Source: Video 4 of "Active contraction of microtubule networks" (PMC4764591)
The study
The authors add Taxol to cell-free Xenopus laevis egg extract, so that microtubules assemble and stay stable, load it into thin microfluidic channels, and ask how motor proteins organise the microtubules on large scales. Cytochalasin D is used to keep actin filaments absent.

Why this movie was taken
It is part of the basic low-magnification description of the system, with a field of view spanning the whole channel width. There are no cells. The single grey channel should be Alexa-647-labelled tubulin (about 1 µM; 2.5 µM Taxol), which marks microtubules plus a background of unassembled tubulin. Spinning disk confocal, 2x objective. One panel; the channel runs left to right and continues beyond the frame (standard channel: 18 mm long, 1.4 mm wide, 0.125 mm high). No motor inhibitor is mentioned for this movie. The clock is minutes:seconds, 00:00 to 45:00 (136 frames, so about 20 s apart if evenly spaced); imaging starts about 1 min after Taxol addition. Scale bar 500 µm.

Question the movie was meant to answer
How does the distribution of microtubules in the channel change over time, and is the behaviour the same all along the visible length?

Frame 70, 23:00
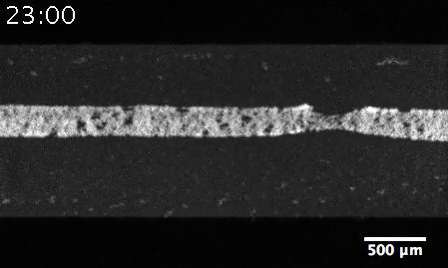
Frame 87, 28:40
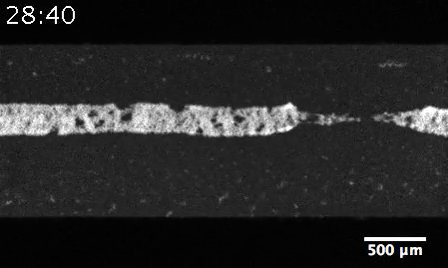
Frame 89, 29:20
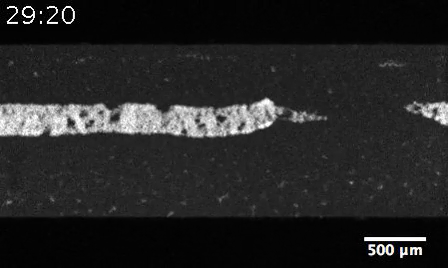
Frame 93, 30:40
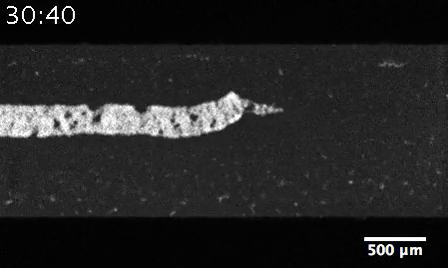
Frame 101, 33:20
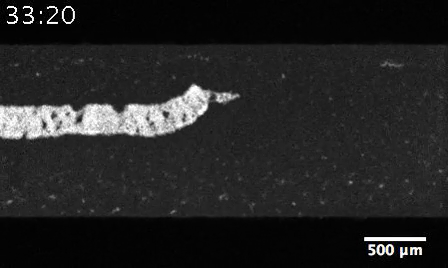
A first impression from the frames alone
A sparse thread holds back a much wider contractile body, and the two sides respond unequally. Frames: from 23:00 to 27:40 the left lip hardly moves, although only a dim, thin neck joins it to the right piece, which retreats about ten times farther. When the thread parts, the left lip jumps from about 0.5 to over 4 µm/s and gel as far as the left end of the view moves too. Inference: either the thread carries a very high stress per bundle, or the left body is nearly force-balanced from beyond the view (a pull from the far left or anchoring) and the small thread load tips the balance. Both sides feel the same thread tension, so their different speeds must come from different contracting lengths, states or anchors outside the view.

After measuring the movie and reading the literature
A thinning thread holds back a microtubule band
In one torn channel, a contracting band of frog-egg microtubules stayed stretched lengthwise until a thread holding about 5% of its tubulin snapped; both halves then changed speed by nearly equal, opposite amounts, and the visible left 1.8 mm shortened along its whole length.

This rests on one tear, with no cut, no inhibitor during a tear and no view of the whole channel, so mechanism is untested.

Taxol-stabilised microtubules in frog egg extract form a band that dynein contracts. In Video 4 the band necks from a notch and breaks between frames 86 and 87. The observation stands: the left body hardly moves while joined to the right by a sparse thread, then contracts along all of its tracked 1.83 mm when the thread parts.

The 'unequal response' does not stand. At the break the left changes by -3.8 µm/s (-4.2 at matched distance) and the right by +4.0. The earlier difference is largely a shared rightward drift of about 0.5 µm/s, present before necking. The drift is not perfectly steady, its cause is out of view, and right-side tracking soon ends.

The thread seems to bear load out of proportion to its tubulin. Lengthwise strain rate is near zero before the break and 1.56e-3 per second just after, decaying over 3.1 minutes. Using strain rate as a load gauge, which is an inference, the neck still held 85-89% of full tension with 5-6% of the body's tubulin, or 14-16 times the stress per tubulin. A rapidly stretching fluid of the band's own material would bear 40-80% of that load with no fitted number, but the prediction is off by about twofold both early and midway. Elastic prestress remains open. The left body does begin retreating at about 24:00, as the neck thins, so the first reader's refutation condition is literally met, although about 83% of the release comes from 28:20 on.

No other movie shows a complete tear. Two well-tracked untorn channels show strain rates 20 to 80 times lower; one has a notch that never runs through.

The source paper mentions the tear in a sentence and measures no recoil. As a lead only, two features fit its theory poorly. The recoil reaches further than its fitted drag suggests, though this weakens if the piece also translates rigidly. And the freed end contracts about 9-20 times faster than the nearly stalled sides, although the theory assumes isotropy. The authors already note a late mismatch and suggest aging. Axial tension in channel-bound actin gels, linear profiles in actomyosin sheets and self-tearing kinesin networks are known, so this is a new case of a known kind. Cutting bands at set times, with the whole channel in view, would decide.

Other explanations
(a) Unequal lengths, states or anchors make the two sides respond unequally to the break: about 15%. Speed changes match within about 10% at the break (-3.8 or -4.2 against +4.0), and the earlier difference is largely a shared rightward drift present before necking. Against my reading: that drift fluctuates, its cause is unseen, and it could itself come from something unequal outside the view.
(b) Elastic recoil of stored stretch instead of active contraction: about 35%, untested. A decay over 3 min and compaction (density 118 to about 150 by 33:20) suit active contraction, but a slow viscoelastic prestress would look alike.
(c) Stage or timing jump: about 2%. Debris is still, the sides move in opposite directions, the clock is regular.
(d) Channel flow causes the jump: about 5%. Flow would carry both sides the same way.
(e) The left body accelerated by itself and broke the thread: about 15%. In its favour, it speeds up from about 24:00, which literally meets the first reader's refutation condition. Against, this follows neck thinning, and about 83% of the final strain rate appears only from 28:20 on. Which drives which is not tested.

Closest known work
Nearest for this event: PMC4764591 (opened, source): reports the same tear; left as new are the neck load estimate, the matched speed changes and the lengthwise recoil.
Nearest in mechanism: PMC5067607 (opened at passages, light-activated actomyosin): in a channel the gel contracts radially first and tension builds along the long axis, aligning fibres. Different: actin, no necking thread or measured recoil in the passages read.
PMC6018151 (opened at passages, actomyosin sheets): velocity falls linearly from free edge to centre and edge speed decays exponentially, as here; rupture only as a rare case.
PMC9835929 (opened at passages, kinesin-4 and microtubules): self-tearing; no thread load or recoil in those passages.
PMC4764552 (opened, Insight article): no tears.
Abstracts only: PMC5007339, PMC9617906, PMC6302072, PMC5673306; recoil after cutting tense actomyosin is established there.

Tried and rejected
Width-threshold lip detection was jumpy. Fixed-range matching saturated at 4.07 µm/s and was rerun wider. Right-body tracks fail after about frame 88 and the leftmost window clips after the break; both excluded there. Smoothed load at frame 85 (0.75) mixed in the break interval; the unsmoothed value is 0.85. A fixed threshold exaggerated widening (231 to 251 µm); half-max width shrank it, and late widening also occurs untorn, so no Poisson claim is made. My first drag test lacked a translation term; adding it weakened the result. Video 5: 0.44 mm width failed, 0.16 mm tracking failed, 0.9 mm strain was erratic.

